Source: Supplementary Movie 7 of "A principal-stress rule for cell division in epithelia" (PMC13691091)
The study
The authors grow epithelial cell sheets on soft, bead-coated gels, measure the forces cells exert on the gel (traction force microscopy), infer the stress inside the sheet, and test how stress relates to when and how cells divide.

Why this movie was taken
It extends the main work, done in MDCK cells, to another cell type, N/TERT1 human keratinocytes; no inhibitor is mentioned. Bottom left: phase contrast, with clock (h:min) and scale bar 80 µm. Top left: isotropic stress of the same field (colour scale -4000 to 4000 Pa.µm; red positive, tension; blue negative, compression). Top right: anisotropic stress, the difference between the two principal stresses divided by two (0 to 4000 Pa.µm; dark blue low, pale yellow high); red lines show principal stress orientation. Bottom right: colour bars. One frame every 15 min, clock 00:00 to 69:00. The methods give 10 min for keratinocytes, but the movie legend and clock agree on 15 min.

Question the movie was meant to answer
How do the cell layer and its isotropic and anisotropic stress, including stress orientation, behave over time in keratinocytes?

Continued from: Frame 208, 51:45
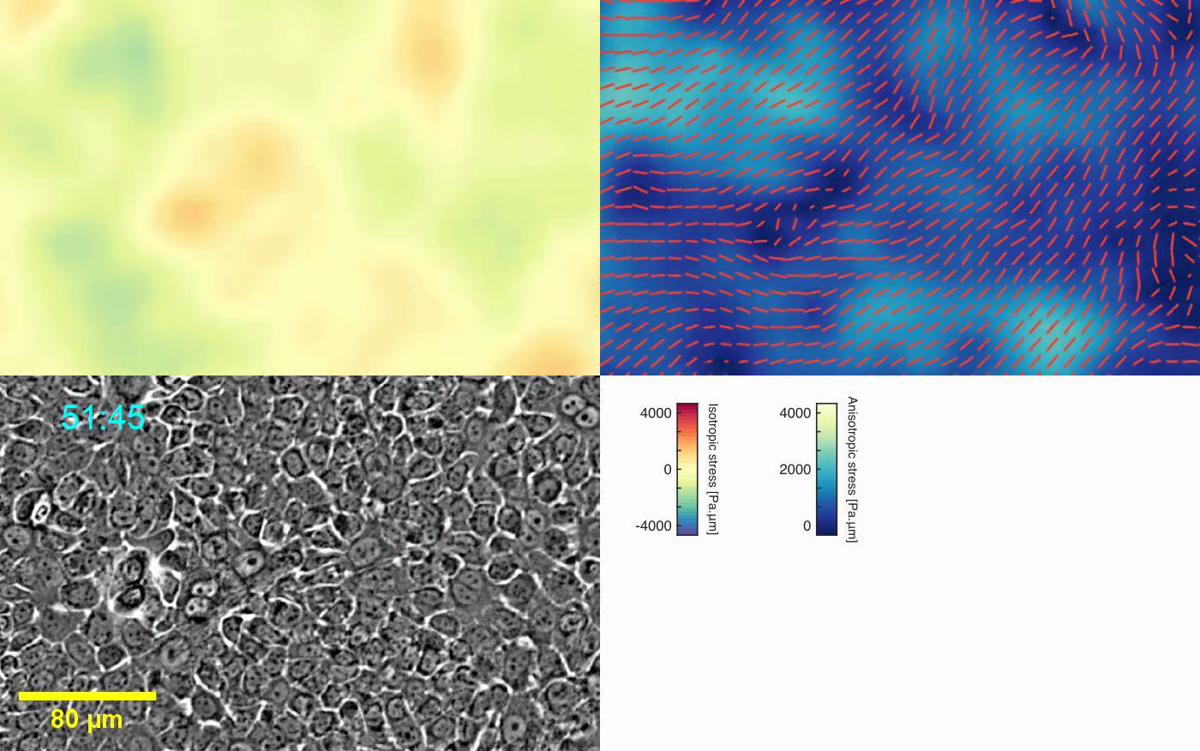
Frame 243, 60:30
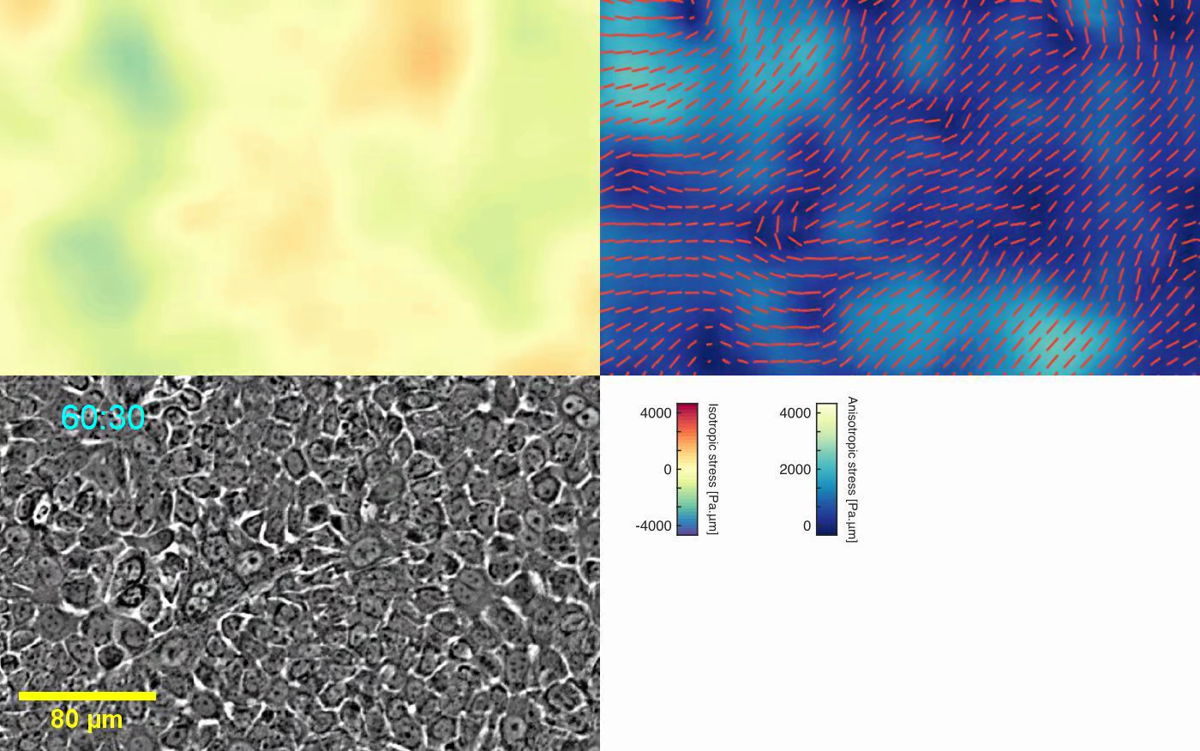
The keratinocytes let their central pull ease while most of the sheet keeps its load pattern. Tension near the large-nucleus cells stays broad, around 1000-1200 Pa.µm, through about 58:15, then weakens to 700-900. The compact group loses its bright rim and looks less tightly gathered over the same late period, which favours my view that its own contraction supplied much of that pull. Compression nearby behaves differently: one patch fades, then returns near -2000, and another strengthens as the tension drops, so it does not simply balance the central pull.

A long, thin oblique line sharpens beside this cluster by 52:15-53:15, extends over more than 100 µm and lasts. It runs roughly along the local stress axis, perhaps as stretched borders or processes, though a wrinkle is possible.

Directional load persists near 2000-2500 in its main domains. Axes swing crosswise beside the cluster and briefly near the margin, but only where anisotropy is low and direction poorly defined. The small bright-rimmed body persists, consistent with retained debris.

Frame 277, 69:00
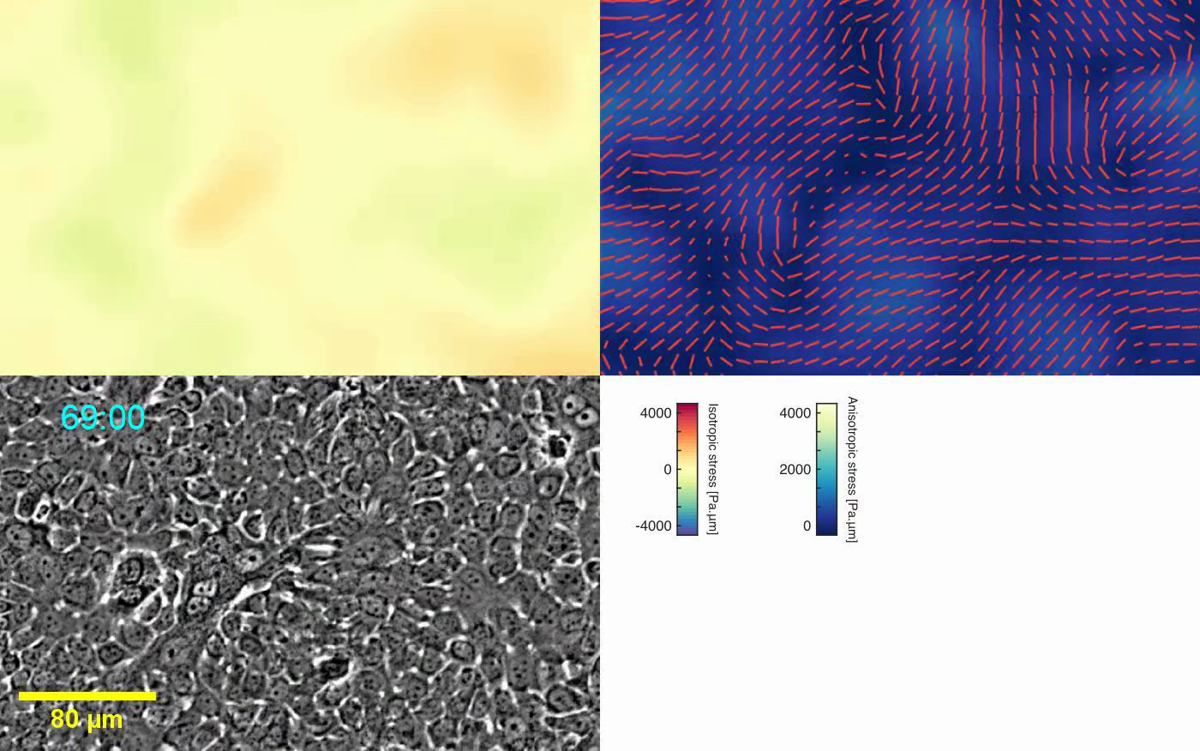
The keratinocytes almost completely unload at the end, after losing little before 64:45. Anisotropy rises briefly at 66:00, to about 2500 Pa.µm at its peaks, then collapses: its mean falls from about 620 at 64:45 to 115 at 69:00, with every domain below about 800. Compression fades from about -1700 to -800 or weaker, while the sheet stays continuous. Falling contractility or adhesion across many cells would explain this better than any single division or death; a drifting force reference could also contribute.

Near one margin, the axes waver from 66:15 as load drops, then turn by up to about 60 degrees by 68:00-69:00, where anisotropy is very weak. Direction there is poorly defined, so this limits only modestly my claim that it outlasts strength.

The central tension shrinks to a small focus along the oblique line, where elongated cells now fan out. This favours stretched cells or processes over a wrinkle. The compact group regains a bright rim as the wider tension fades, weakening my view that its contraction supplied most of that pull.

Beside that margin, one cell breaks into dark clumps within a bright halo from 68:30, probably dying, where stress hovers between weak compression and tension.

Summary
N/TERT1 keratinocytes pull on the gel and on one another, so load is shared across many cells. From 00:00 to 08:00 the sheet is loosely packed and restless: local displacement starts near 10 µm per 15 minutes and slows to 2-5 µm. Patches of tension and compression near 4000 Pa.µm appear, move or fade within 15 minutes to a few hours, and strong anisotropic domains form, turn and break up. The largest squeeze appears at 04:30, reaches about 100 µm at 05:15 and dissipates by 07:30.

Cells then pack more tightly, still dividing, and after 12:30 move less than 1 µm per 15 minutes. One strong focus stays beyond 4000 from 13:15 to 17:15 and blends into its surroundings by 21:00. At 34:15 load is weak but widely aligned, around nearly stationary large-nucleus cells in mild tension. Brief compressive pulses still cross one side at 31:15 and 41:15. Moderate domains persist until about 64:45, then anisotropy almost vanishes by 69:00. Denser packing, maturing junctions and falling contractility probably contribute, but none is measured. Cells rounded or divided in compressed, near-neutral and mildly tensile places.

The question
The movie answers the descriptive question clearly for this field, but only partly for keratinocytes in general. The layer goes from mobile and uneven to packed and slow. Isotropic and anisotropic stress both shrink and fluctuate less, though not steadily (00:00, 02:15 and 05:00 against 34:15): mean anisotropy falls from about 1900 in the first hours to below 500 around 18:00-24:00, recovers to nearly 900 by 36:00-39:00, then collapses after 66:00. The paper's MDCK and MCF10A movies keep patchy stress to their end, so this collapse is not general; a reference drift here cannot be excluded. Orientation forms multicellular domains throughout. Early ones reorganise within 15 minutes to hours (02:15); from about 34:00 they largely keep their axes over three hours, until weak load near one margin turns by up to about 60 degrees after 66:15. Anisotropy can be high near zero isotropic stress, so the two carry different information. One field, uncertain edge inference and saturated early colour scales limit generality and cause.

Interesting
At 04:30-05:00 compression centred near one cell formed before it contracted into a bright sphere. The sphere did not die: from 09:30 it settled over or into a neighbour, and by 15:30 it lay flat with an ordinary nucleus, while that neighbour divided at 17:30. This may be reversible extrusion or entosis with escape, letting a squeezed sheet store and regain a cell. I am fairly sure it respread, unsure whether it was internalised. Membrane-labelled confocal imaging, ROCK inhibition and imposed compression would test it.

Large-nucleus cells stay nearly still for over a day with mild tension over or beside them, and may act as mechanical anchors. One very large cell divided at 22:45, and its two daughters remain paired as the compact group to 69:00, so size alone does not mean leaving the cycle. I am fairly sure of the association, not of identity or cause. DNA content, involucrin and keratin 10 staining, and local ablation would help.

Cell borders look less continuous and more overlapping at 69:00 than at 34:15, as load falls. Cells may be starting to stratify, sharing load between layers and complicating a two-dimensional stress estimate. This is a guess, since focus could also change. Confocal sections and varied calcium would test it.

